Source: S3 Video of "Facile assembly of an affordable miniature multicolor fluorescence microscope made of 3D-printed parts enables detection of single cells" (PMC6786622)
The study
The authors build a low-cost, roughly 7 cm microscope from 3D-printed parts, LEDs, plastic emission filters, a small plastic lens and a Raspberry Pi colour camera, and test it in bright-field and three fluorescence channels. The sample stage is threaded like a nut on a bolt and is turned by hand to focus.

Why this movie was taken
It is a test of video recording on a moving sample. Human monocytic THP-1 cells stained with Calcein-AM (green) are pushed by syringe, at about 150 µm/s, through a single long serpentine channel 40 µm wide and 20 µm high. The centre of the device was focused and video recorded in bright-field and in the green fluorescence channel. The paper gives a 100 ms exposure for its fluorescence stills of this test. The movie opens with a title card; a clock is printed bottom right (00:31 in the last frame, probably min:s; its format is not stated). No scale bar is visible in the two frames checked.

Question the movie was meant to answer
What can this microscope record of cells moving through a channel, in bright-field and in green fluorescence?

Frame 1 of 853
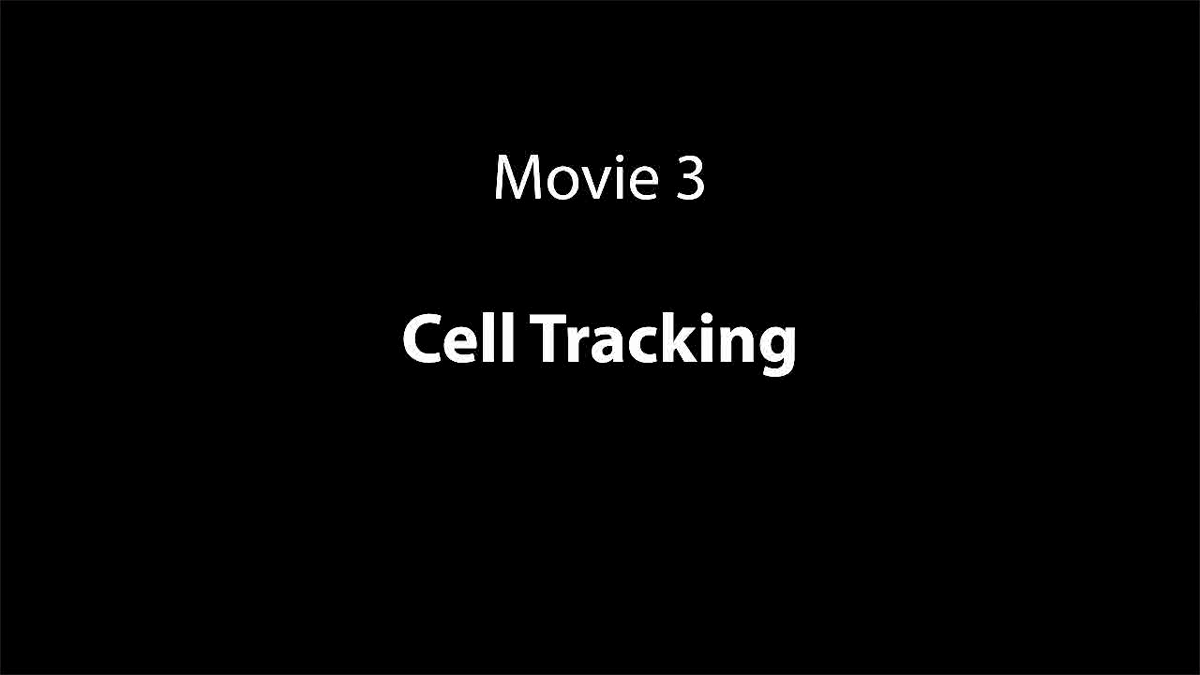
The system is a suspension of THP-1 cells, a human monocytic leukaemia line, carried through a narrow serpentine channel. THP-1 cells normally grow unattached and rounded, typically about 12–15 µm across, so a channel 40 µm wide and 20 µm high should let them pass without much squeezing while keeping them in a thin layer. The syringe drives them: at about 150 µm/s the flow is laminar, and a cell's speed should depend mainly on how close it rides to the walls, not on crawling, which is far slower.

Calcein-AM enters cells as a non-fluorescent ester. Esterases inside the cell cleave it to fluorescent calcein, which is charged and stays behind an intact membrane. Green signal therefore reports enzyme activity and membrane integrity, and marks the cytoplasm of living cells; bright-field should show cells and channel walls by refraction and absorption, whether or not the cells are alive.

The experiment probes whether the small microscope can follow these passing cells in both modes. At a 100 ms exposure, if the video used it, a cell would travel about 15 µm, roughly its own diameter, so its fluorescence should smear along the flow.

The frame holds only the title card, so no cells, channel or flow can be assessed yet.

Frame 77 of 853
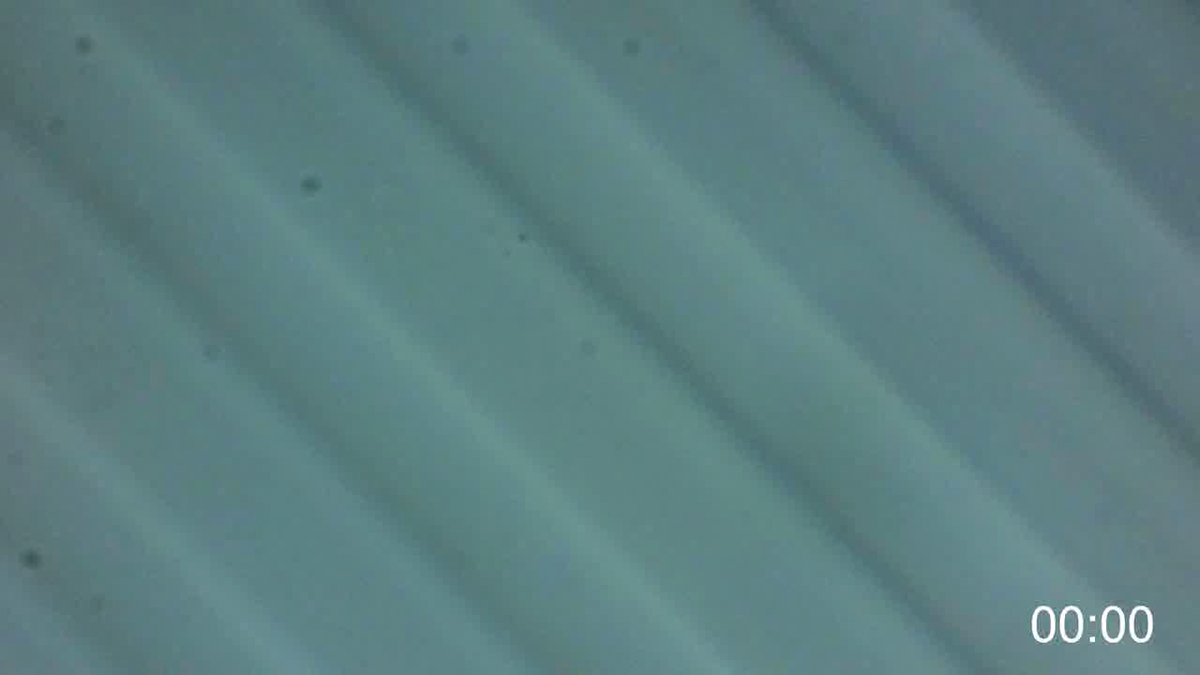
The serpentine is now in view in bright-field, with its straight, parallel runs crossing the field, but no THP-1 cell can be identified with confidence at clock 00:00. Each channel wall refracts light into a dark or bright edge, so fluid-filled lanes alternate with solid walls of similar width; this frame alone does not show which is which.

If one band is the 40 µm channel, a THP-1 cell should span about a third of it. The scattered dark specks are closer to a tenth of a band, and they lie in neighbouring bands alike, so they are probably dust or debris rather than cells. Unstained cytoplasm absorbs little light, so a cell passing slightly out of focus could also be missed here.

Only one bright-field moment is available, so neither flow nor its direction can be read yet, and calcein is not being tested. An object of cell size that moves along a band would identify both cell and channel.

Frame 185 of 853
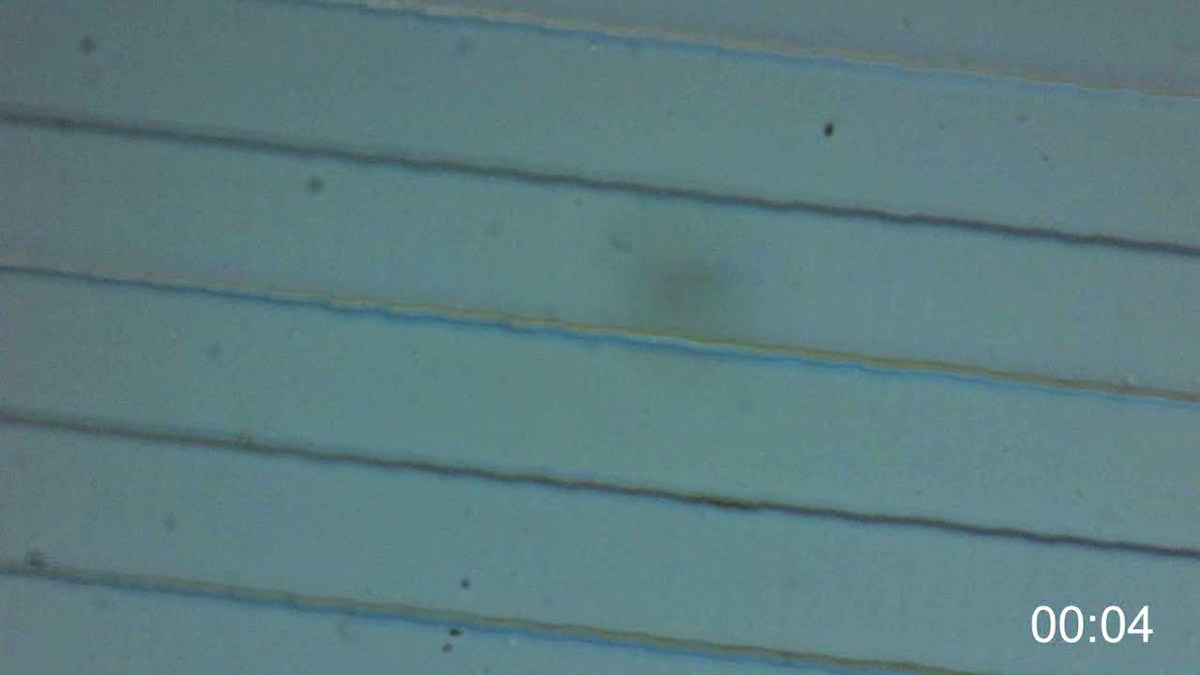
No THP-1 cell can be seen riding the flow by clock 00:04. What changes is the device: the serpentine turns and its walls sharpen, as expected when the threaded stage is screwed into focus by hand. The channel runs are now resolved as nearly equal lanes. Alternate walls look different, probably because the two sides of a channel refract light in opposite directions, but which lanes hold fluid is still unclear.

Several specks noted earlier stay put while the device turns, so they lie on the optics, not in the channel. Other small specks and a blurred patch shift with the walls, so they are probably debris fixed to the device, the patch out of focus.

If a lane is 40 µm, a cell at 150 µm/s would cross this field in about 2 s. The patch stays beside the same wall for about that long, which argues against a carried cell. Cells may be absent here or too transparent to detect, so flow remains untested.

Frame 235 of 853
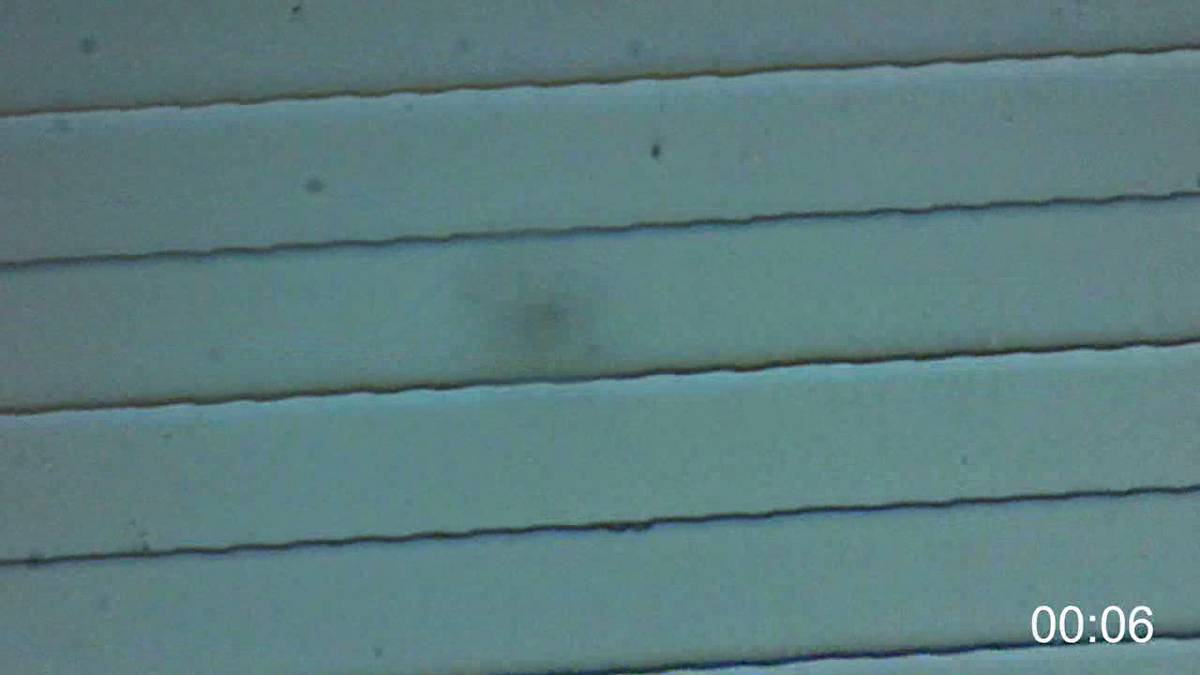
The serpentine comes into much sharper focus, but still no THP-1 cell is seen passing through it by clock 00:06. The device turns slowly at first, then swings quickly near the end as the stage is screwed further. The walls shrink from broad, fringed bands to thin dark lines with rippled edges, the ripple probably left by the mould that shaped the channel.

The compact speck and the blurred patch keep their places relative to a thickened spot on one wall throughout the turn, so neither is carried by fluid. The patch also stays blurred while the walls sharpen, so it probably lies at another depth, outside the 20 µm channel. This strengthens the reading of fixed debris.

At this focus, an object 12–15 µm across should be easier to detect. Cells may therefore be absent or sparse in these runs, though low contrast could still hide some. Flow and calcein remain untested.

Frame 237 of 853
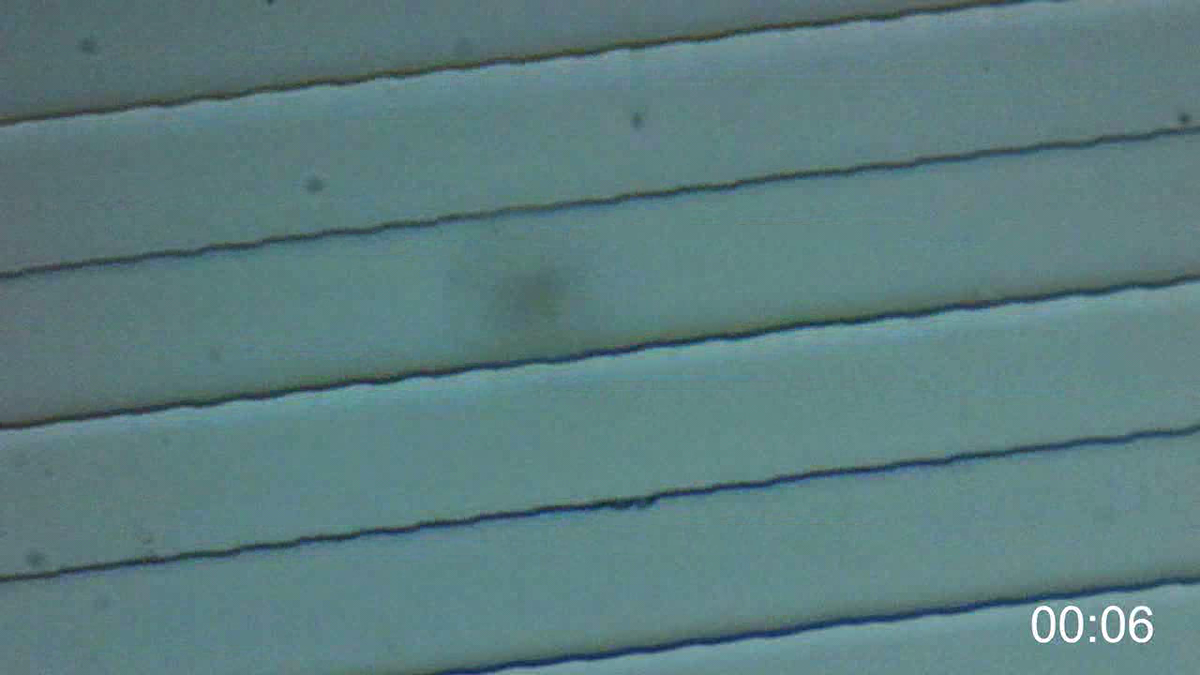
No THP-1 cell enters or moves through the serpentine in this brief step, and the only motion is the device turning a few more degrees as the stage is screwed. The swing noted earlier continues. The compact speck, the blurred patch and the thickened spot on the wall all move about as far as one rigid turn predicts, and a second small speck comes in at the edge with the device.

The two frames are probably about 0.08 s apart, judging by the clock. In that time, a cell carried at 150 µm/s would go about 12 µm, roughly its own diameter and near a third of a lane if a lane is 40 µm. Neither the speck nor the patch shows such an extra shift along its lane, which fits fixed debris. The interval is too short to say whether cells are absent or merely sparse, and calcein is still not being imaged.

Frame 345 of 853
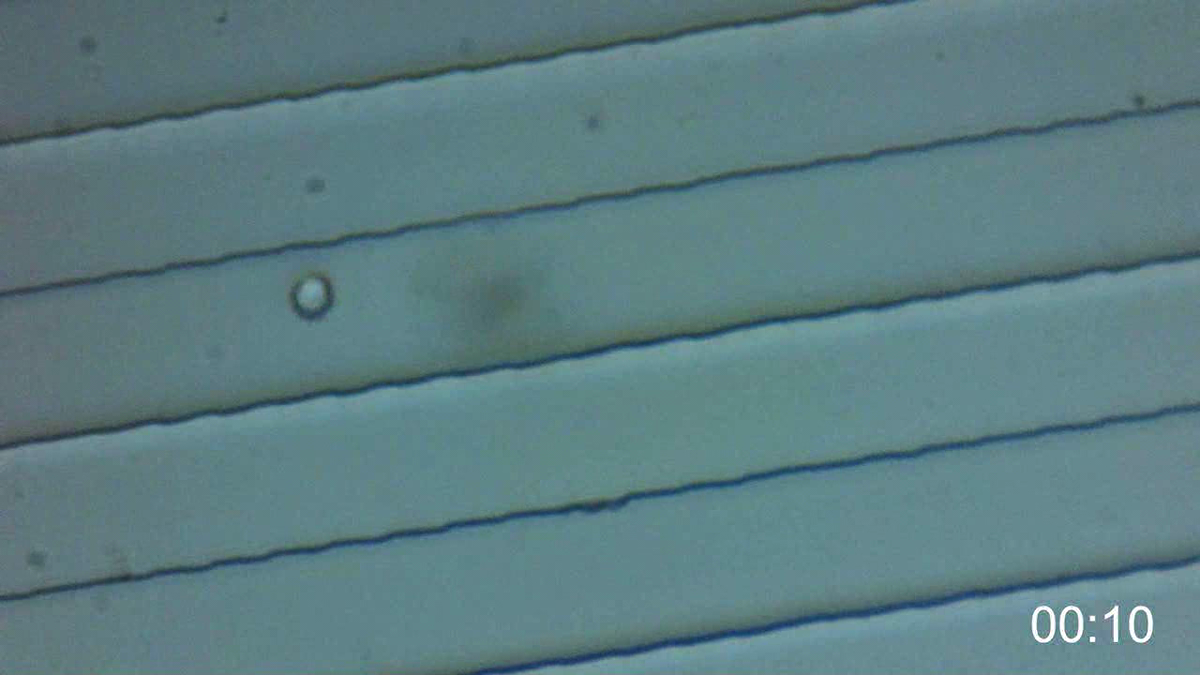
A THP-1 cell is very probably now being carried through the channel, the first convincing one so far. After the device overshoots focus, turns back and comes to rest by 00:08, a round body enters the run and moves along it. It spans roughly a quarter to a third of the lane; if the lane is 40 µm, that is about 11 µm, near the size of a THP-1 cell.

By the clock it covers about 95 µm per 0.7 s over two successive steps, or about 130 µm/s. This steady speed, close to the stated 150 µm/s, fits syringe-driven flow rather than crawling. The cell stays about a third of the way across the lane and stays round, as expected for laminar flow without squeezing. It passes the blurred patch without deflection, supporting the patch lying at another depth.

Its dark rim and bright centre show that it refracts light strongly, so my concern that cells might be too transparent weakens; sparse cells are likelier. Its lane holds fluid, but bright-field cannot tell whether the cell is alive.

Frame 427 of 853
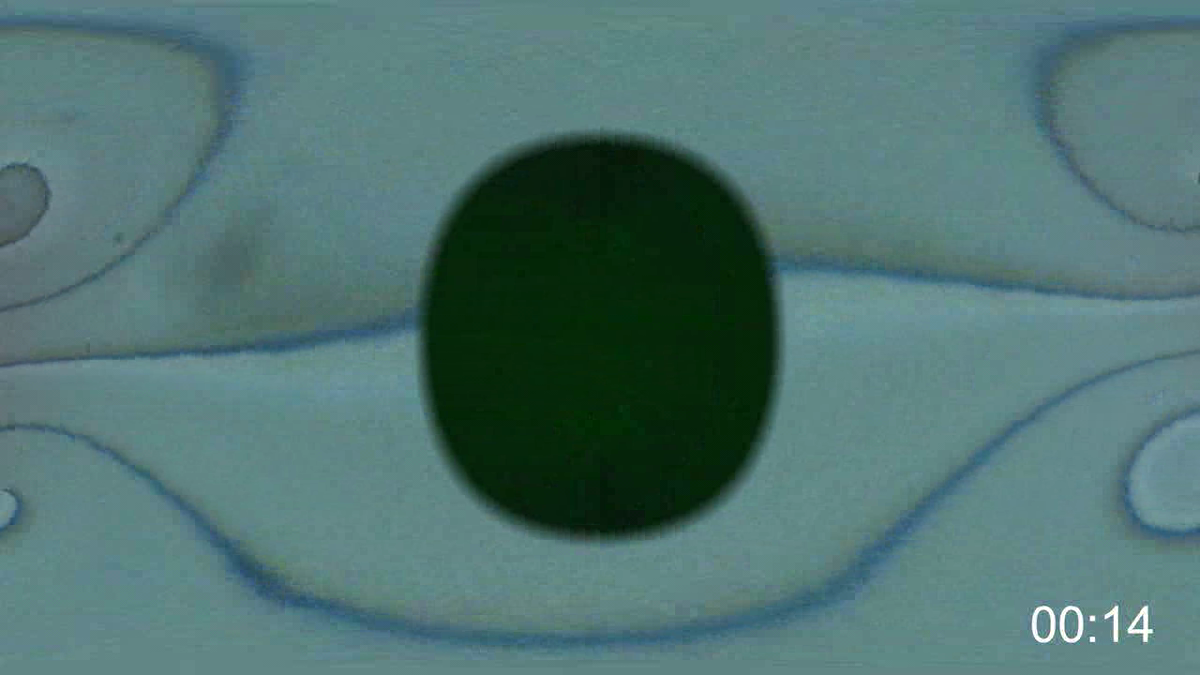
The flow carries the probable THP-1 cell on along its run and out of view early in 00:11. If the lane is 40 µm wide, the cell covers about 65 µm in its last half-second in view, or roughly 120–130 µm/s, little changed from before. It stays round and about a third of the way across the lane all the way. At this speed and channel size, viscosity far outweighs inertia, so a cell probably stays on the streamline it entered on.

No second cell appears in any run through 00:13. A cell at this speed takes over 2 s to cross the view, so the suspension is probably sparse, though settling or clumping upstream could also space cells out.

At 00:14 the bending walls are a video transition, not channel deformation. The calcein channel begins to appear, but only a dark background with faint specks shows, so it says nothing yet about living cells. After this edit, the clock may not link the two recordings.

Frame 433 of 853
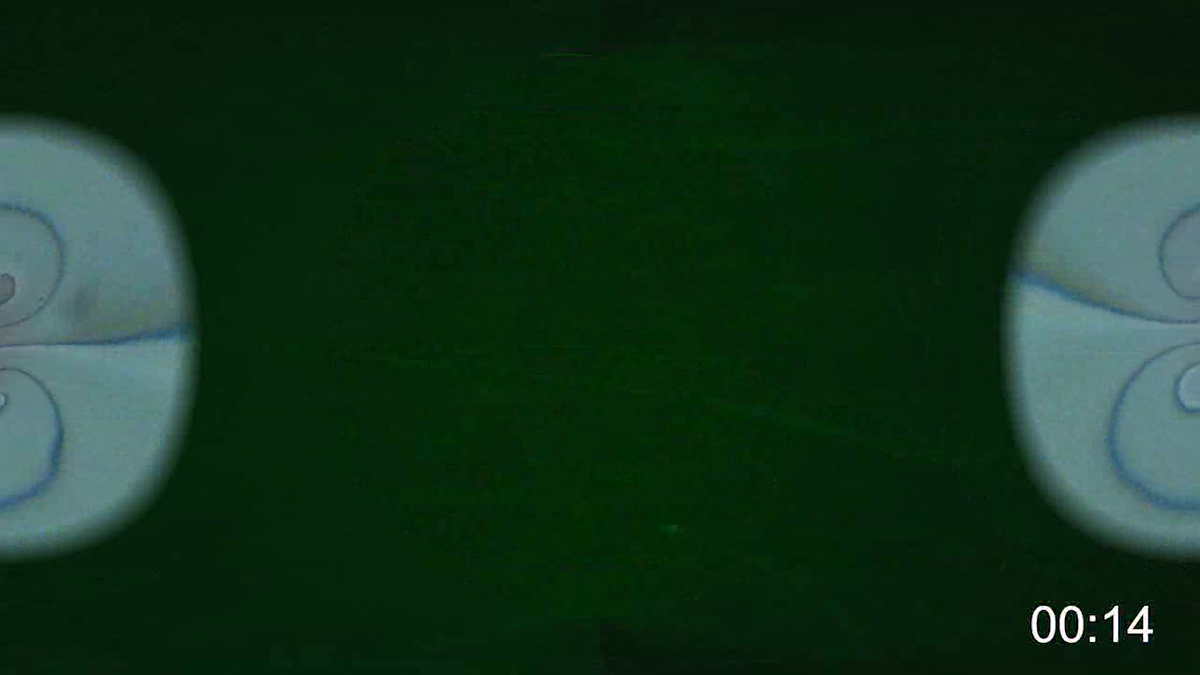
No calcein-bright THP-1 cell can be identified as the fluorescence recording takes over, so live cells are still unshown. A dim glow fills the view without clear lane-shaped contrast. Calcein leaked into the medium should brighten the fluid lanes, so excitation light passing the plastic filters, or autofluorescence of the device, is probably a larger source. A few faint lines may be channel walls scattering light.

One small bright speck shifts outward, but along nearly the same direction from the centre of the view as the opening transition, then stays put over the last two frames. Stretching by the transition explains this better than flow. If magnification matches bright-field, it is only about a third of a cell's diameter, so debris, a cell fragment or noise is likelier than a whole cell.

The interval is probably about a quarter of a second, too short for this empty view to mean that staining failed in a sparse suspension.

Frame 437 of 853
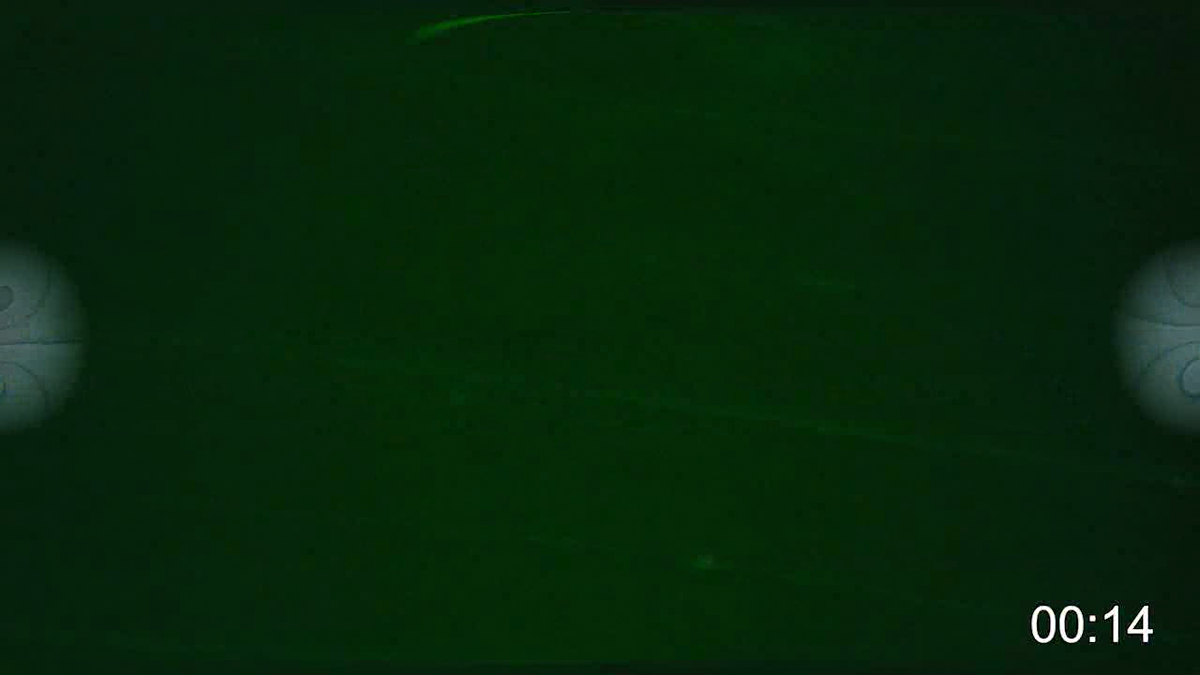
A calcein-bright THP-1 cell is very probably in view now, in a run near the edge of the field, but the closing transition draws its image out. It shows as a thin curved streak, the strongest signal so far, which thickens and brightens from a faint trace while one end stays nearly fixed. A passing cell blurred by exposure should smear along its lane, whereas this streak bends away from the faint lines, so the transition shapes it. A signal much brighter than the wall lines and the fixed speck fits a cell holding calcein better than debris or a channel edge.

Those lines are now longer, straighter, roughly parallel and evenly spaced, which strengthens the reading of channel walls scattering light. The small speck lies close to one, so it is probably debris at a wall. It moved outward again, so it had not settled as I wrote, but the surrounding picture is still stretching too.

In about 0.16 s, a cell at 150 µm/s would travel only about 24 µm, too little to separate flow from this distortion.

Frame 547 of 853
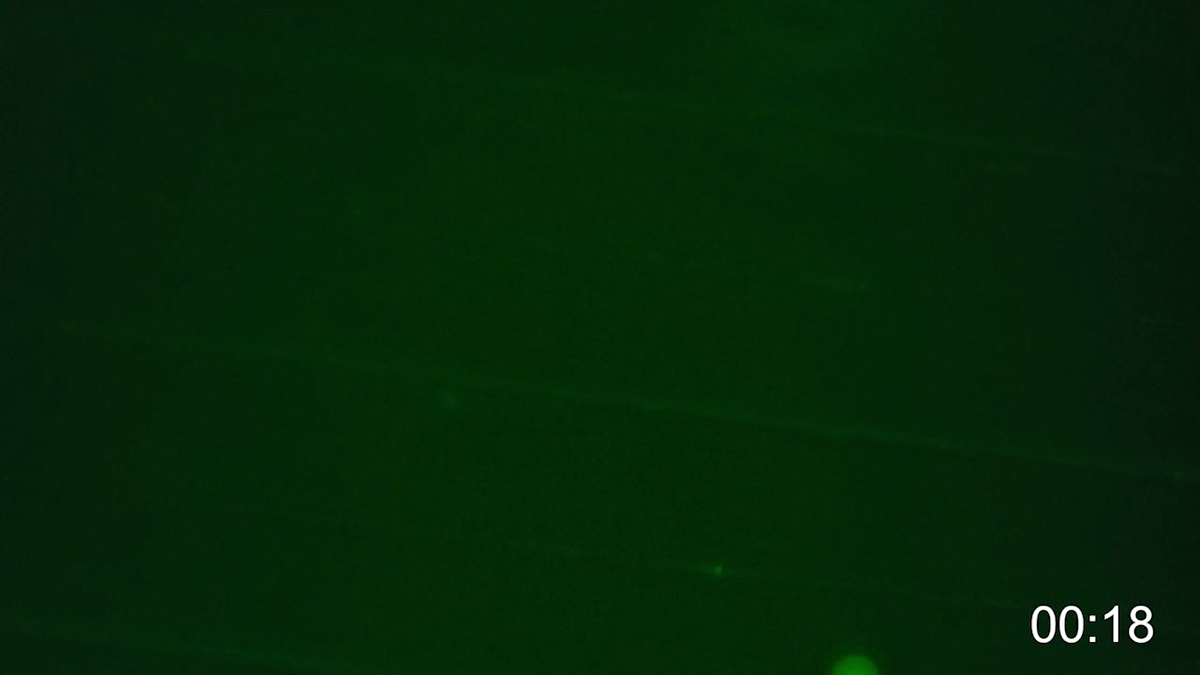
Calcein-bright THP-1 cells are now clearly being carried through the serpentine, in opposite directions in alternate fluid runs. Retained calcein shows esterase activity and a membrane intact enough to hold dye. As the transition ends, the curved streak rounds up into a single cell, which rides out along its run by 00:15. At 00:16 two cells cross the next run but one the opposite way, and from 00:17 a fourth follows the next run but one again, moving like the first. That is the pattern of one channel folded back and forth, with solid walls between its runs.

If a lane is 40 µm, the cells measure about 10–13 µm. The first moves at about 310–330 µm/s and the pair at 300–360 µm/s. The leading, larger cell of the pair draws slightly ahead, the gap widening from about 60 to 75 µm, so they are not stuck together. The fourth slows from about 275 to 130–160 µm/s while keeping its place across the lane, so the drive itself is probably weakening.

All stay nearly round, so I was wrong to expect one-diameter smearing; the exposure was probably well below 100 ms, unless playback was sped up. The smaller cell of the pair is also dimmer, perhaps from less dye-filled volume, dye load or depth. The small wall speck stays fixed, supporting debris.

